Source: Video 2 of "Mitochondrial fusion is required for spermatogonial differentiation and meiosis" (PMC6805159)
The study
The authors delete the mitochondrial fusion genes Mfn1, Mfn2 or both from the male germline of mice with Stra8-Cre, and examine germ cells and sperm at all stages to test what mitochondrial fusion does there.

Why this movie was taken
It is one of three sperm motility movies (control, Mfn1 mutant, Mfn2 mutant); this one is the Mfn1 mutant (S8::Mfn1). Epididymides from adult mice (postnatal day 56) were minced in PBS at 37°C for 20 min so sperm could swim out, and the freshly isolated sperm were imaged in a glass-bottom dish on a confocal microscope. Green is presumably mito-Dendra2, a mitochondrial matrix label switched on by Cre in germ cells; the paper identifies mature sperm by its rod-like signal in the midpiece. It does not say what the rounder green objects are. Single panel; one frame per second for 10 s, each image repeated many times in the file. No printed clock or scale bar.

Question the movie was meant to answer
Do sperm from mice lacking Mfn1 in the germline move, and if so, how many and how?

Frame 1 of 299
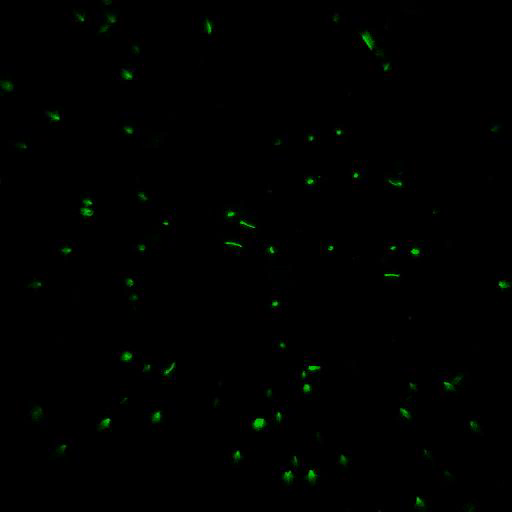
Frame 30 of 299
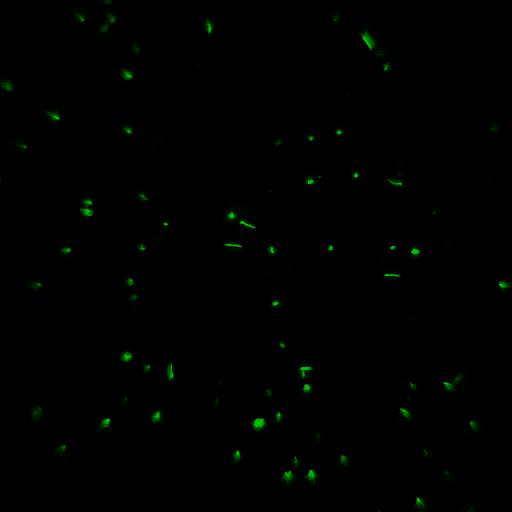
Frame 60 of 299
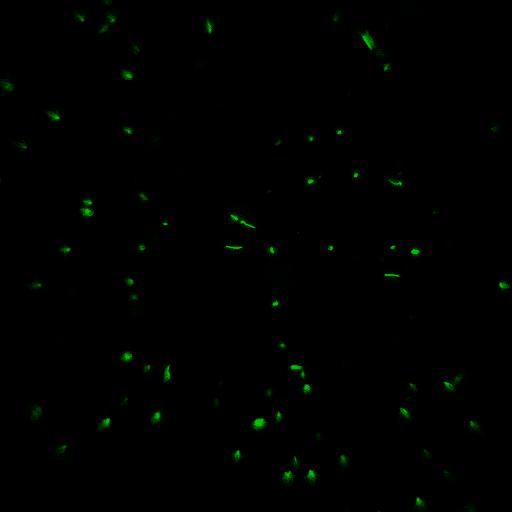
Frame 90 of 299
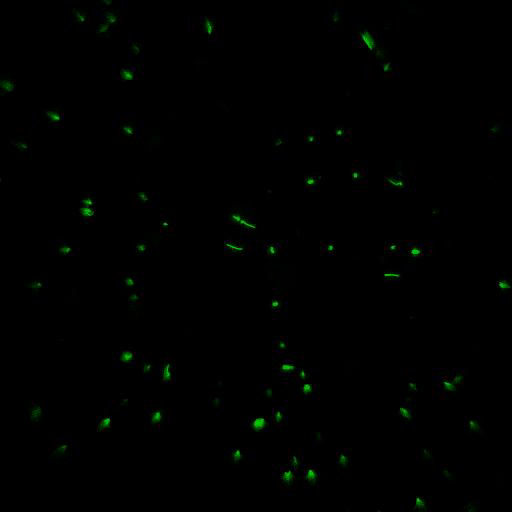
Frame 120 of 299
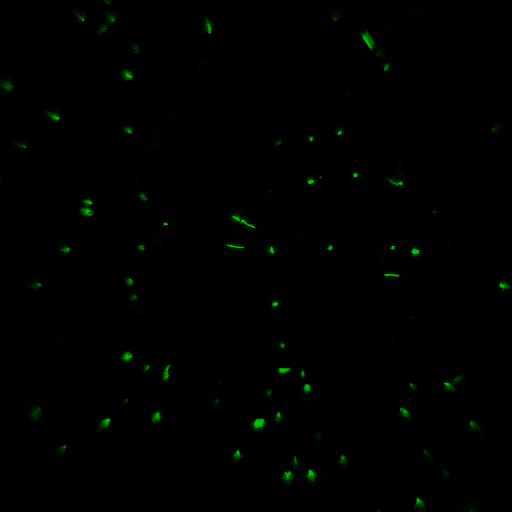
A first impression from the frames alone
A bending midpiece goes through an ordered, slow-looking curvature cycle of about 6-7 s. Seen: curvature goes in sequence from one side (first image), through nearly straight, to the other side (third and fourth images), back to straight (sixth), strongly to the first side (seventh), relaxing (eighth and ninth), then over again (tenth). Same-side extremes are about 6-7 images apart, and straight shapes fall between the extremes. Known: mouse sperm normally beat several times per second, so sampling once per second would usually give scrambled phases. Inference: either this axoneme bends extremely slowly (failing ATP supply, or a stiff or poorly switching axoneme), or a fast beat close to a whole number of cycles per second is aliased into a false slow rhythm. Only about one and a half cycles are seen, in one cell. The notes report the alternation but not this order or apparent period.

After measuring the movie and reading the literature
One mutant sperm tail bends in apparent order
One sperm from a mouse lacking Mfn1 in its germ cells bends its midpiece from side to side in what looks like a seven-second rhythm, but ten images at one per second cannot tell a truly slow beat from a faster beat caught at odd moments, and mouse sperm without nutrients are already known to beat very slowly.

The test that would settle this, faster imaging or a second sampling rate, cannot be run on ten images, and the one internal cross-check failed. What follows concerns one sperm, 1 of 7 midpieces followed in the Mfn1 movie.

A mouse sperm normally beats several times a second, so snapshots one second apart should catch its midpiece in scattered shapes. The first reader saw one midpiece bend one way, straighten, bend the other way and return, about every seven seconds.

The bending is real: +12, +5, -12, -8, -8, +5, +29, +12, +5, -20 degrees, SD 13.7 against 1.0 for a motionless rod. A sinusoid of about 6.8 s fits (R2 0.85, p 0.019), and dropping any image does not change it. But this is the best of nine moving rods, about p 0.17 after correction, and the cell was chosen for looking ordered. Smoothness alone reaches only p 0.07-0.09. The rod's tilt does not share the cycle (R2 0.11, p 0.67), and bend and tilt together are not ordered (p 0.26).

A truly slow beat would be plausible and ordinary. These sperm were isolated in PBS for 20 minutes. Wild-type mouse sperm without substrate slow to 1.1 Hz in 20 minutes and 0.24 Hz in 60, and stop after about 40 minutes in another study. Simulated slow beats always give the observed pattern. Aliasing remains open: stable fast beats give it 11% of the time, jittered ones 1-7%, random phases 0.5%, and any stable frequency has a one in three chance of appearing at six seconds or slower. Mouse sperm cycles are variable, which weakens aliasing without removing it.

Nothing ties this to Mfn1. A second Mfn1 midpiece is marginally cyclic (p 0.054). Of 14 control and Mfn2 midpieces followed, none showed such a cycle, but most were stuck and swimmers could not be followed. Two control rods turned slowly and smoothly too, so slow movement is not peculiar to the mutant.

The source paper reports near-complete motility loss, with about 8% of Mfn1 sperm motile, and lower COX and SDH staining in mutant sperm. In the passages and figures seen it gives no beat frequency or single-cell curvature.

Conclusion: a weakly beating, barely travelling sperm was undersampled; its frequency and cause are untested. My estimate is about 50% a real sub-hertz beat, 25% aliasing, 20% irregular bending, 5% other.

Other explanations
1. Faster steady beat aliased to about 0.15 Hz (about 25%). For: one random stable frequency in three gives an apparent period of 6 s or longer; stable 3-8 Hz beats reach the observed lag-1 order 34-37% of the time. Against: the full sinusoid in the observed band arises only 11% of the time with no jitter and 1-7% with jitter; published tethered mouse sperm have large cycle-time variability. Not excluded.
2. Irregular bending or rolling that fell in order by chance, helped by selection (about 20%). For: axis angle disordered, joint path p 0.26, smoothness p 0.07-0.09, about 0.17 after correction for 9 rods. Against: scanned p 0.019; stable when any one image is dropped.
3. Passive flow, drift or collision (below 5%). Against: static rod fixed to about 0.3 px and the bend reverses side.
4. Compression or display artefact (below 1%): 0.3 against 13.7 deg.
5. An Mfn1-specific axonemal switching defect: no test available here.

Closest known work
Nearest: PMC3401232 (opened). Wild-type mouse sperm attached to a FluoroDish in substrate-free buffer slow from 3.52 to 1.10 Hz (20 min) and 0.24 Hz (60 min), 300 Hz imaging. Same: epididymal mouse sperm, no added substrate, sub-hertz beating. Differs: wild type and HS buffer. Left as new: at most one Mfn1-mutant cell with an apparent 0.15 Hz bend, frequency unproven. PMC6848031 (opened): nutrient-free mouse sperm stop moving after about 40 min and are rescued by glucose and pyruvate. PMC8159377 (opened): tethered mouse sperm beat at about 7 Hz with large cycle-time variability. PMC8707932 (opened): Mfn1/Mfn2 deletion in haploid cells leaves male fertility intact, so any effect would have to come from earlier deletion. PMC4354980 (abstract only): rolling and transient attachment of mouse sperm, a possible source of changing apparent bend.

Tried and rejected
Codec or repeated frames as the cause: rejected. Drift: static rod stays put. Axis angle as an independent read-out of a slow cycle: failed. Matched comparison with control and Mfn2: only 4 and 10 tracks, mostly stuck cells, no swimmers. Ordering elsewhere: bend lag-1 was as ordered or more in 1 control rod (p 0.015, bend always one-sided, -1 to -10 deg) and 1 Mfn2 rod (p 0.014, drifting +4 to -9 deg), but neither fits a cycle (scan p 0.10 and 0.51); so lag-1 order alone is not diagnostic. The static rod also gives lag-1 0.28 from 1-deg fluctuations. My first draft said the second Mfn1 midpiece was not cyclic; its bend is in fact two-sided and marginal (p 0.054). Multiple rods in control images as a sign of frame averaging: could not be separated from several sperm, not used. Searches returned no beat-frequency measurement in Mfn1-null sperm in the titles and openings shown.

